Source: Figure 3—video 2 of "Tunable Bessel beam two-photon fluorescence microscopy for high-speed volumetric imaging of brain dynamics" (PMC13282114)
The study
The authors build a two-photon microscope that scans an axially stretched (Bessel) focus, so each 2D frame is a projection through a whole volume, and use it in the brains of living mice to image blood vessels, neurons and microglia.

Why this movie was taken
It is part of the blood flow measurements in mouse cortex without stroke. Blood plasma is labelled with dextran-conjugated Rhodamine B (bright); red blood cells are unlabelled and so appear dark within the bright vessels. Single greyscale panel. The volume is 400×400×120 µm, about 40–160 µm below the pia, so vessels at different depths overlap in one image. It was acquired at 58 volumes per second, probably with the 0.4 NA beam. The printed clock runs from 0 to 19.946 s; the file has only about 300 distinct frames, so it seems to show fewer frames than were acquired (about 0.07 s apart if evenly spaced). No scale bar; about 1.6 µm per pixel if the frame is the full field. Whether this mouse was awake or anaesthetised is not stated.

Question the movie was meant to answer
Can the movement of blood cells be followed in individual vessels throughout the volume, so that flow speed can be measured?

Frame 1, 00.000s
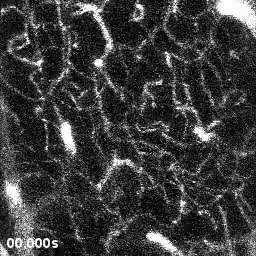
The upper cortex is supplied by a continuous microvascular network: arterioles dive from the pia, feed a mesh of capillaries a few micrometres wide, and drain into venules that climb back to the surface. Dextran-conjugated Rhodamine B labels the plasma, while red blood cells exclude it. In mouse cortical capillaries, red cells usually squeeze through in single file, bringing oxygen close to neurons, so each cell should appear as a dark plug between stretches of labelled plasma. The experiment asks whether those plugs can be followed in many vessels at once, since their displacement over time gives flow speed.

At the start, the network is widely filled with plasma, and the tissue between vessels stays dark, consistent with dextran being held in by the blood-brain barrier. Thin, winding capillaries branch throughout the field; some apparent crossings are probably vessels at different depths projected together. The few thick, intense segments are larger vessels, probably arterioles or venules partly running along the depth axis, where more plasma adds to the signal; one frame cannot tell which. Many capillaries look beaded, as expected if red cells interrupt the plasma, though noise also breaks up these faint lines. Flow, its direction and any stalls can only be judged from later frames.

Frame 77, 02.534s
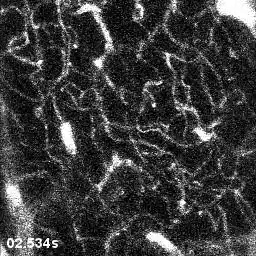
Blood is probably moving through the capillary mesh while the vessels themselves hold still. Every branch keeps its course, but the plasma signal within thin capillaries comes and goes. The capillary curving below the short, thick vessel right of centre is patchy at the start and again near 0.5 s, is almost continuous by 0.83 s, breaks up at 1.3 s and is traced again at 2.53 s. This is what passing red cells should do, displacing labelled plasma and then letting it refill. Noise accounts for some of the flicker in such faint lines.

The thick vessels stay filled, probably because many cells and much plasma are averaged across their width and depth; their signal is also near saturation, which would hide flow. Their calibre does not visibly change, so there is no sign of dilation or constriction.

In awake mouse cortex, capillary red cells average about 0.7 mm/s, with a range of 0.1 to 3.6 mm/s (PMC6636997), so a given cell would have crossed any of these capillaries many times over in 2.5 s. No direction is clear yet, and no stalled segment stands out.

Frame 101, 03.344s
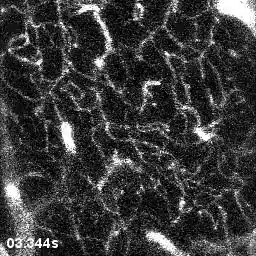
Individual capillaries now gain and lose plasma signal out of step with each other, which fits separate trains of red cells entering each branch. The hook-shaped capillary near the centre dims around 2.95 s, then recovers and is very bright at 3.34 s. Below it, the wavy capillary weakens near 2.8 s, returns as a nearly continuous line by 3.07 s, and is broken into speckle at 3.34 s. Because neighbours change in opposite directions, uniform illumination flicker cannot explain this, though noise or slight axial tissue motion still could.

The likely cause is the uneven sharing of red cells at branch points, known from other work: one capillary receives a run of cells while another carries mostly plasma. The recovery of both vessels argues against a lasting stall.

The hook also gives a first hint of direction. Plasma fills mainly its short arm at 3.31 s, and by 3.34 s the descending limb is filled as well, so a cell-poor stretch of plasma probably enters through the arm. A cell moving 0.5 mm/s would advance about 17 µm between consecutive moments 0.034 s apart, short enough to be followed. The thick vessels show no clear calibre change.

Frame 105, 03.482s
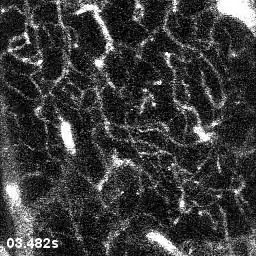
A run of several red cells is probably entering the hook-shaped capillary near the centre through its short arm, behind a stretch of plasma. At 3.38 s plasma has left the arm while the bend and limb are still filled; at 3.41 s the arm is almost empty, and by 3.43-3.48 s the bend and upper limb have cleared as well, while plasma shows again at the arm's free end. Both the leading plasma and the gap behind it move from arm to limb. The edge between them advances about 5-8 µm per 0.034 s, or 0.15-0.25 mm/s, slow but within the capillary range. Noise or axial motion would hardly carry both edges the same way.

The lower limb does not empty with the arm. At 3.43-3.48 s it stays filled together with a short leg leading to a bright spot beside it, making an inverted V under the dark bend. Since the arm has no plasma to give, that plasma probably comes from a second capillary, rising along the depth axis at the spot and joining the limb. Overlap in depth could imitate such a junction.

The branch toward the thick vessel right of centre shows no lasting stall, and the thick vessels keep their calibre.

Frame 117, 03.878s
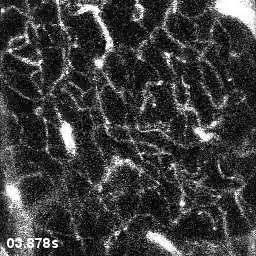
Plasma is probably refilling the hook-shaped capillary near the centre behind the run of red cells, and again the short arm leads. The limb is still broken at 3.53 s; the arm brightens by 3.60 s and is strongest at 3.67 s while the limb stays patchy. The bend and upper limb fill by 3.74 s, and plasma reaches the lower limb by 3.88 s. Clearing and refilling in the same order strengthens arm-to-limb flow. The edge behind this plasma moves about 12 µm per 0.034 s, near 0.35 mm/s, rather faster than the run of cells before it.

At 3.60 s the limb and the short leg to the neighbouring spot again form an inverted V below a bend that holds little plasma, as expected if a second capillary supplies the limb there.

Right of centre, below the short thick vessel, a curved capillary carries plasma only in its upper part at 3.53 s and mainly beyond its bend at 3.67 s, and is patchy at 3.74 and 3.88 s. Successive red cell groups probably cause this, but the sequence is too weak to show direction. The thick vessels keep their calibre, so no dilation is evident.

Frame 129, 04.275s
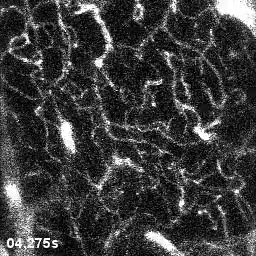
Plasma and red cells probably keep passing through the hook-shaped capillary near the centre, now without one clear front. Its arm is filled at 3.98 and 4.00 s, the limb is traced to its foot at 4.21 s, and the limb is thinner by 4.28 s. Where the limb drains is not settled. A faint arched capillary seems to run from its foot down toward the wavy capillary and is traced at 4.28 s, but it lies barely above noise and does not reliably fill after the foot. The limb may equally leave along the depth axis, where the projection hides its path.

Below the short thick vessel, the curved capillary fills almost without a gap at 3.91 s and is followed to that vessel by 4.05 s, then thins again by 4.28 s. This supports an anatomical connection but gives no firm direction.

Near the short thick vessel, the branch junction is nearly continuous by 4.21-4.28 s, probably because fewer red cells interrupt its plasma then. The wavy capillary breaks up again at 4.28 s. No lasting stall or calibre change is evident.

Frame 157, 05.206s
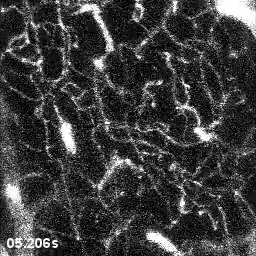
Red cells probably keep passing through the capillary mesh in irregular trains, and one of these can be followed through the hook-shaped capillary near the centre. The arm is loaded with plasma at 4.45-4.48 s, the plasma moves into the limb by 4.53 s, and the arm is depleted at 4.57 s, presumably by the red cells behind it. The edge advances at about 0.36 mm/s from arm to limb, matching the earlier passages. The hook is filled again by 4.74 s, so it is not stalled.

At 4.57 s, with the arm depleted, plasma traces the lower limb and the short leg to the neighbouring spot as an inverted V. This repeats the pattern seen when the arm last emptied and fits a second capillary, rising along the depth axis at the spot, that joins the limb and supplies it with plasma. At 4.74 s the leg is empty while the limb is filled, so the two supplies probably vary independently.

Below the short thick vessel, the curved capillary weakens near 4.91 s and is almost continuous by 5.21 s, as is the arched branch to that vessel. Neither appears to be stalled, and no clear calibre change is seen in the thick vessels.

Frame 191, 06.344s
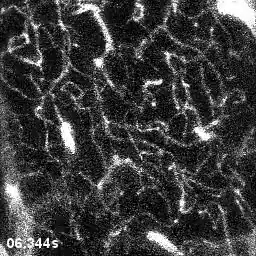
Red cells probably still enter neighbouring capillaries in independent trains. By 6.34 s the hook-shaped capillary carries its strongest plasma signal of the interval in the short arm, while its limb is patchy. The same arrangement preceded limb filling near 3.7 s, so a cell-poor stretch of plasma is probably entering through the arm. No sharp front passes before then, which suggests red cells were spaced more evenly in this second, so the interval adds no speed.

The branch reaching the short thick vessel stays plasma-rich until about 5.78 s, then weakens and is broken by 6.34 s, probably as more red cells pass. The curved capillary below it is sparse beyond its bend at 5.41 and 5.78 s and is retraced by 6.34 s, arguing against a stall.

The spot beside the limb's foot stays visible however the limb changes, which fits a capillary running along the depth axis. At 6.34 s it is filled while the leg joining it to the limb is faint, so its plasma is not then traced into the limb. No clear calibre change is evident.

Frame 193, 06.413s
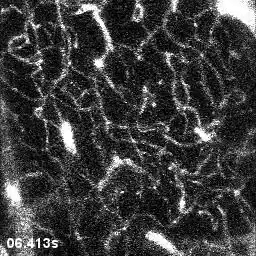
A short stretch of plasma, probably with few red cells, has just passed through the hook-shaped capillary near the centre, as the filled arm at 6.34 s suggested it might. The arm is filled first. By 6.38 s its free end has faded while the bend and upper limb carry the plasma, and by 6.41 s the arm is nearly empty and the signal runs down the limb to its foot. Both edges of this stretch move the same way, the clearest support so far for arm-to-limb flow. The trailing edge covers about 25 µm in 0.07 s, near 0.36 mm/s, the same as in earlier passages; the patchier leading edge is faster but harder to place.

The curved capillary below the short thick vessel fills beyond its bend last, at 6.41 s. If it drains into that vessel, the vessel is probably a venule, but one such sequence could be chance or noise. The thick vessels keep their calibre.

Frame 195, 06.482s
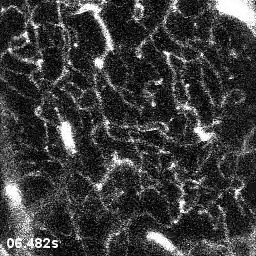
The stretch of plasma has probably left the hook-shaped capillary through its foot, with more red cells behind it. The limb, filled at 6.41 s, is patchy by 6.45 s and nearly empty at 6.48 s, while plasma begins to reappear in the arm, most clearly at its free end. This repeats the arm-to-limb order. The limb fades along its length without a sharp edge, so it adds no better speed than the 0.36 mm/s of the edge just before.

The spot beside the foot stays filled while the limb empties, and the short leg between them is still faint. If the spot is a capillary rising along the depth axis to join the limb, its plasma has not yet reached the limb; a separate vessel at another depth would look the same at this moment.

The curved capillary, continuous at 6.41 s, is broken by 6.45 s and faint beyond its bend at 6.48 s, probably as red cells enter. Its clearing shows no clear order, so the suggested drainage into the short thick vessel remains untested.

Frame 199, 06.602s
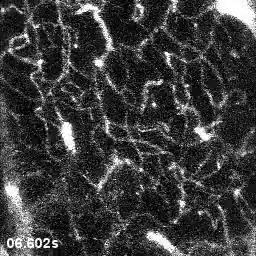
A second stream of plasma probably enters the hook-shaped capillary from the spot beside its limb. The spot is brightest at 6.50 s while the limb is empty; by 6.57 s the short leg from the spot is bright and bends into the limb, and the spot itself has faded; by 6.60 s the leg has emptied and the limb is filled to its foot. The order is spot, leg, limb, so the junction is a confluence rather than a fork: a capillary rising along the depth axis joins the one coming from the arm. The arm is filled again at 6.53-6.60 s, so both supplies reach the limb together. One such sequence could still be noise.

Plasma probably runs through the curved capillary below the short thick vessel and toward that vessel. Its upper part is filled at 6.50 s, while the stretch beyond the bend is still faint. By 6.53 s the signal reaches the vessel, and by 6.60 s the upper part has cleared first. This repeats the earlier filling order and supports drainage into a venule. Covering some 30-50 µm in 0.034 s would mean about 1-1.5 mm/s, fast for a capillary, so separate plasma gaps may have been merged.

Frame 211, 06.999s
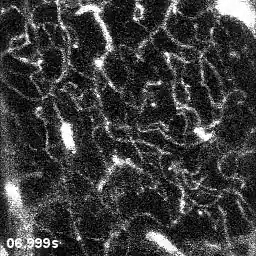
At least three capillaries probably meet at the short thick vessel. By 7.00 s plasma traces the curved capillary below it, the arched branch from the junction and, on the far side, a third branch that had been only a short stub at 6.60 s. In mouse cortex, first-order branches are about three times as numerous on the venous side as on the arterial side (PMC6636997), so this fits the suggested venule without proving it. The curved capillary fills, breaks up and refills more than once, with its far stretch often the faintest.

Farther below, a looping capillary is a fragment at 6.60 s, appears as an arc at 6.74 s and is clearest at 7.00 s, while an oblique neighbour fades at those two times. Uneven red cell sharing could explain this, but so could slight axial motion between depths.

In the hook-shaped capillary, the limb carries plasma to its foot at 6.88-6.90 s while the arm is weak, and the arm is partly filled again by 7.00 s, so it is not stalled. The thick vessels show no clear calibre change.

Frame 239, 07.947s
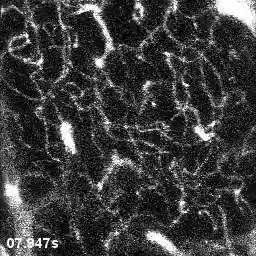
Red cells probably enter the hook-shaped capillary near the centre in bursts, each behind a stretch of plasma. The arm is filled at 7.28-7.31 s, the plasma moves into the limb and reaches the foot by about 7.45 s, and the arm empties behind it, with an edge moving at about 0.36 mm/s. A second burst follows: by 7.95 s the arm's free end has emptied while the bend and limb still hold plasma, as at 6.38 s. This again fits arm-to-limb flow.

The side capillary at the neighbouring spot probably adds its own irregular supply to the limb. The short leg between spot and limb carries plasma at 7.31 and 7.48 s, but at 7.95 s it is empty, so the spot stands isolated while plasma from the arm fills the limb to the foot. Independent cell trains in two merging capillaries would do this, though overlap in depth could imitate the junction.

Below the short thick vessel, the curved capillary loses plasma beyond its bend by 7.17 s, refills by 7.48 s and is sparse again at 7.95 s, so it is not stalled. Farther below, the looping capillary has faded while its oblique neighbour has returned. The thick vessels keep their calibre.

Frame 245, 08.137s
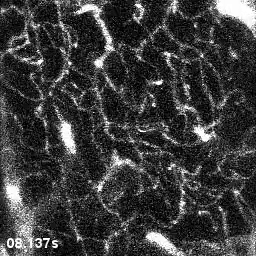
Plasma-rich stretches and red cell runs probably still alternate through the hook-shaped capillary near the centre, from arm to limb. The arm's free end is strongly filled at 8.00 and 8.03 s while the limb is patchy. By 8.07 s that end has emptied and the bend and upper limb hold the plasma; by 8.14 s plasma remains in the lower limb and the arm is loaded again. The trailing edges move at about 0.27-0.36 mm/s, matching earlier passages.

At 8.14 s the bend and upper limb are dark, yet the lower limb and the short leg to the neighbouring spot form a filled inverted V. The leg's plasma cannot have just come down from the emptied bend, so it probably enters from the spot, in keeping with two capillaries merging there.

The arm's free end was empty at 7.95 and 8.07 s, about 0.14 s apart. That is close to a mouse heartbeat, but two cycles cannot separate pulsation from chance spacing of cells.

The wavy capillary below appears to continue into the curved capillary near the short thick vessel: plasma traces both almost without interruption at 8.10 s, then gaps return. The thick vessels keep their calibre.

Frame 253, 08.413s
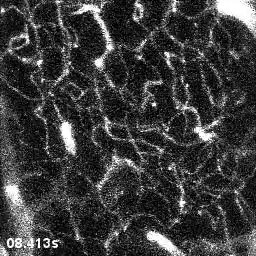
Plasma probably runs again through the curved capillary toward the short thick vessel, in the same order as before. At 8.24 s only its upper part is filled. By 8.28-8.31 s the signal reaches past the bend, and at 8.38-8.41 s a nearly continuous line approaches that vessel. An advance of about 30 µm in 0.035 s would mean roughly 0.9 mm/s, plausible for a fast capillary. The repeated order supports drainage into a venule, but merged plasma gaps or noise could still mimic it.

In the hook-shaped capillary, the arm is loaded at 8.14-8.17 s, and arm and limb are traced together by 8.24 s. They dim at 8.28 s and are filled again by 8.38 s, consistent with arm-to-limb flow and no stall.

Farther below, plasma probably leaves a U-shaped capillary and climbs the oblique one that continues from it to the thick vessel. The U is filled until 8.24 s and then fades, while the oblique part brightens and is clearest at 8.31-8.38 s. The plasma advances about 7-9 µm per 0.034 s, or 0.2-0.25 mm/s, much slower than in the curved capillary. If both empty into the thick vessel, that makes a venule more likely. The thick vessels keep their calibre.

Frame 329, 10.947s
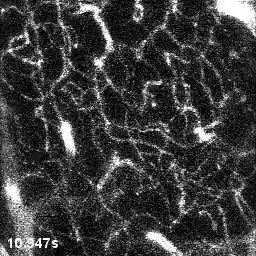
Flow in the U-shaped capillary below the short thick vessel probably almost halts for about half a second. Plasma enters the U by 8.48 s and then stays there, brightest at 8.8-8.9 s, creeping toward the oblique part at only about 0.03 mm/s, against 0.2-0.25 mm/s just before. It moves on from about 9.0 s and the U is faint by 9.67 s. A brief plug by a slow cell, or a pressure balance at a branch, could do this, but the cause is not visible. Other capillaries keep flickering at this time, so it is local and not a general drop in flow.

In the hook-shaped capillary, another plasma stretch followed by red cells runs from arm to limb near 9.5 s. The side leg from the neighbouring spot carries plasma at 9.67 and 10.50 s, in keeping with a second supply merging into the limb. The curved capillary is continuous at 8.84 s, faint beyond its bend at 9.24 s, filled again by 10.50 s and weak at 10.95 s.

A thin capillary runs from the branch junction above the short thick vessel toward the start of the curved capillary, reaching it at 8.84 s and recurring later. It is probably a cross-connection, though overlap in depth could imitate one. The thick vessels show no clear calibre change.

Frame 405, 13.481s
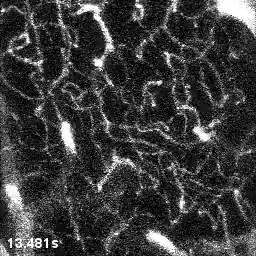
Red cells probably keep passing unevenly through an open network, and no capillary followed here shows a lasting stall. In the hook-shaped capillary near the centre, three bursts enter through the arm, near 11.0, 11.8 and 13.2 s, each a stretch of plasma with a cleared gap behind it that moves down the limb. The first advances at about 0.3 mm/s. Direction and speed are thus unchanged since the earlier passages, while the intervals of one to two seconds are irregular.

The limb's second supply varies separately. Plasma lies in the limb and along the leg from the neighbouring spot at 11.77 s; at 12.21 and 13.03 s the leg is empty and the spot stands isolated, and at 13.48 s the leg is traced again. This fits two merging capillaries with their own cell trains, though overlap in depth remains possible.

The arched branch to the short thick vessel is fullest at 11.77 s and patchy at 13.03 s. The thin suspected cross-connection also fades and returns, so it is probably a real perfused vessel. The curved capillary's last stretch stays faint at these moments. The thick vessels show no clear calibre change.

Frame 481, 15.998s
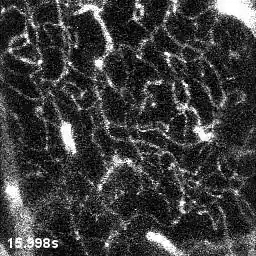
Red cells probably continue to pass in irregular trains through open capillaries. In the hook-shaped capillary, the strongest burst of this interval enters the arm near 15.2 s: plasma runs ahead into the limb, the arm is empty at 15.29 s, and the gap reaches the bend by about 15.4 s. Its edge moves at roughly 0.3 mm/s from arm to limb, as before. By 15.57 s the limb is filled to its foot.

Two limbs converge on the branch junction above the short thick vessel, and their plasma changes separately: the limb nearer the hook is continuous at 14.74 s, while its neighbour is strongly traced by 16.00 s. Differing red cell supply could explain this, although noise contributes.

The last stretch of the curved capillary is weak at 15.17 and 15.57 s and is clearly followed to the thick vessel at 16.00 s. This makes the anatomical connection more likely, without by itself establishing drainage or identifying a venule.

The spot beside the hook's limb often stands isolated here, notably at 13.91 s, when the leg carries little plasma. The leg is filled at 15.17 s, so the side capillary is still perfused. No followed capillary shows a lasting stall, and the thick vessels keep their calibre.

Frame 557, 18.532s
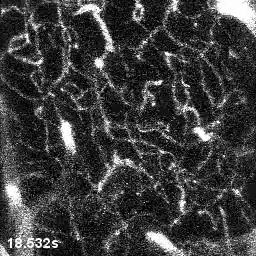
Red cells probably still pass in irregular trains through open capillaries. In the hook-shaped capillary, a plasma stretch and the cells behind it run from arm to limb near 18.1 s, at about 0.36 mm/s: the arm is empty at 18.10 s while the limb is filled. The short leg from the neighbouring spot carries plasma at 16.45 and 18.53 s, as expected if a side capillary merges into the limb.

The curved capillary's last stretch near the short thick vessel is visible at 16.45 s while its upper part is faint. The line is nearly continuous again by 18.10 s, but plasma is lost beyond the bend at 18.53 s. The arched branch into the same vessel breaks up at 16.84 s and refills by 17.27 s, so neither shows a lasting stall.

Below the thick vessel, the oblique capillary carries plasma by 18.10-18.53 s while the U-shaped part leading into it is faint. This repeats the pattern of 8.3 s and fits plasma passing from the U up the oblique part toward the thick vessel, which makes axial motion a less likely cause. The thick vessels keep their calibre.

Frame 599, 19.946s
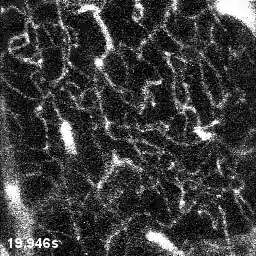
Red cells probably still pass in irregular trains through an open network, and the last 1.4 s show no lasting stall. The curved capillary refills beyond its bend by 18.77 s and can be followed to the short thick vessel until 19.71 s, then thins at 19.95 s. This strengthens the anatomical connection. On the far side, the third branch also carries plasma at 19.95 s.

Below the thick vessel, the oblique capillary loses its plasma by 18.77 s and partly regains it near 19.5 s. From about 19.6 s a dark run, probably red cells, climbs from the U-shaped part into the oblique one with plasma behind it, at about 0.1 mm/s, slower than this vessel's earlier 0.2-0.25 mm/s. A short bright segment at 19.24 s belongs to the neighbouring looping capillary; it fades at 19.48 s and then reappears, and red cell passage or pulsatile tissue motion could cause that.

The thick vessels keep their calibre. Overall, plasma and red cell sequences gave direction in the hook-shaped capillary and its side branch (about 0.2-0.5 mm/s), in the curved capillary (near 1 mm/s) and in the U-shaped and oblique capillary (0.03-0.25 mm/s), and they could be followed only at close spacing.

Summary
Capillaries bring red cells close to neurons, probably in single file, with each cell displacing labelled plasma. Over 20 s the cortical network stayed open and anatomically stable, while capillary plasma signal repeatedly broke up and refilled, often out of step between neighbours (for example 2.9–3.3 s). Red cells entering branches in irregular trains is the likeliest cause, though noise and small tissue motion contribute.

In the central hook-shaped capillary, plasma stretches followed by red cell runs passed from arm to limb throughout (clearest at 3.3–3.9, 6.34–6.48, 7.3–7.5, 8.0–8.14, 15.2–15.4 and 18.1 s), at roughly 0.2–0.5 mm/s. A side capillary, rising along the depth axis at the neighbouring spot, feeds the same limb (6.50–6.60 s). Three paths carry plasma toward the short thick vessel: the curved capillary (about 1 mm/s), the arched branch fed by the limb nearer the hook (about 1.4 mm/s) and the U-shaped capillary through its oblique part (0.2–0.45 mm/s). Flow in the U almost halted at about 8.45–9.0 s and then resumed. No followed capillary showed a lasting stall, and thick vessels showed no clear calibre change.

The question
Largely yes for direction and approximate speed, but not for every vessel. The frames are about 0.034 s apart, every second acquired volume. Comparing consecutive frames over the whole recording gave a clear flow direction in about a quarter of 82 capillary stretches tested across the field, mostly with displacements of 0.1–1 mm/s, within the range known for mouse cortical capillaries (0.1–3.6 mm/s, PMC6636997). The hook, its side branch, the curved, the arched and the U-shaped capillaries gave the same directions in both halves of the movie.

What moves is usually a group of cells or a plasma gap; no single cell was tracked. Saturation hides flow in thick vessels, noise obscures faint capillaries, and projection underestimates speed along depth. At the full 58 volumes per second, a cell moving 0.5 mm/s advances about 9 µm per volume, so more vessels should be measurable.

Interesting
1. Two supplies merge in the hook's limb. Plasma from the arm and plasma from the spot reach the limb in turn, and the spot fills before the leg and the leg before the limb, so this is a confluence rather than a fork. Confidence is high for flow order and moderate for the junction, because overlap in depth could mimic it. A high-resolution depth stack would test it.

2. The tissue sways by only a fraction of a micrometre at 6.7 Hz, about 400 beats per minute, with a harmonic, and capillary brightness follows. This is probably the heartbeat; one study kept isoflurane-anaesthetised mice near this rate (PMC8327163), but it does not settle whether this mouse was anaesthetised. The hook's red cell bursts come irregularly, mostly 0.5–2.8 s apart, and do not lock to this rhythm. A simultaneous ECG would test it.

3. The short thick vessel is probably a draining venule, since three capillary paths carry plasma toward it and none was seen to carry it away. Confidence is moderate to high; the flow in its third, far-side branch could not be read. Tracing it to the pia and labelling arteriolar smooth muscle would decide.

4. The U-shaped capillary slowed to about 0.03 mm/s for half a second near 8.7 s without its neighbours stopping. Brief stalls, mostly under 8 s, are known from Bessel imaging of mouse cortex (PMC10495839). Whether a white cell or a local pressure balance caused this one is unknown; labelled leukocytes would help.

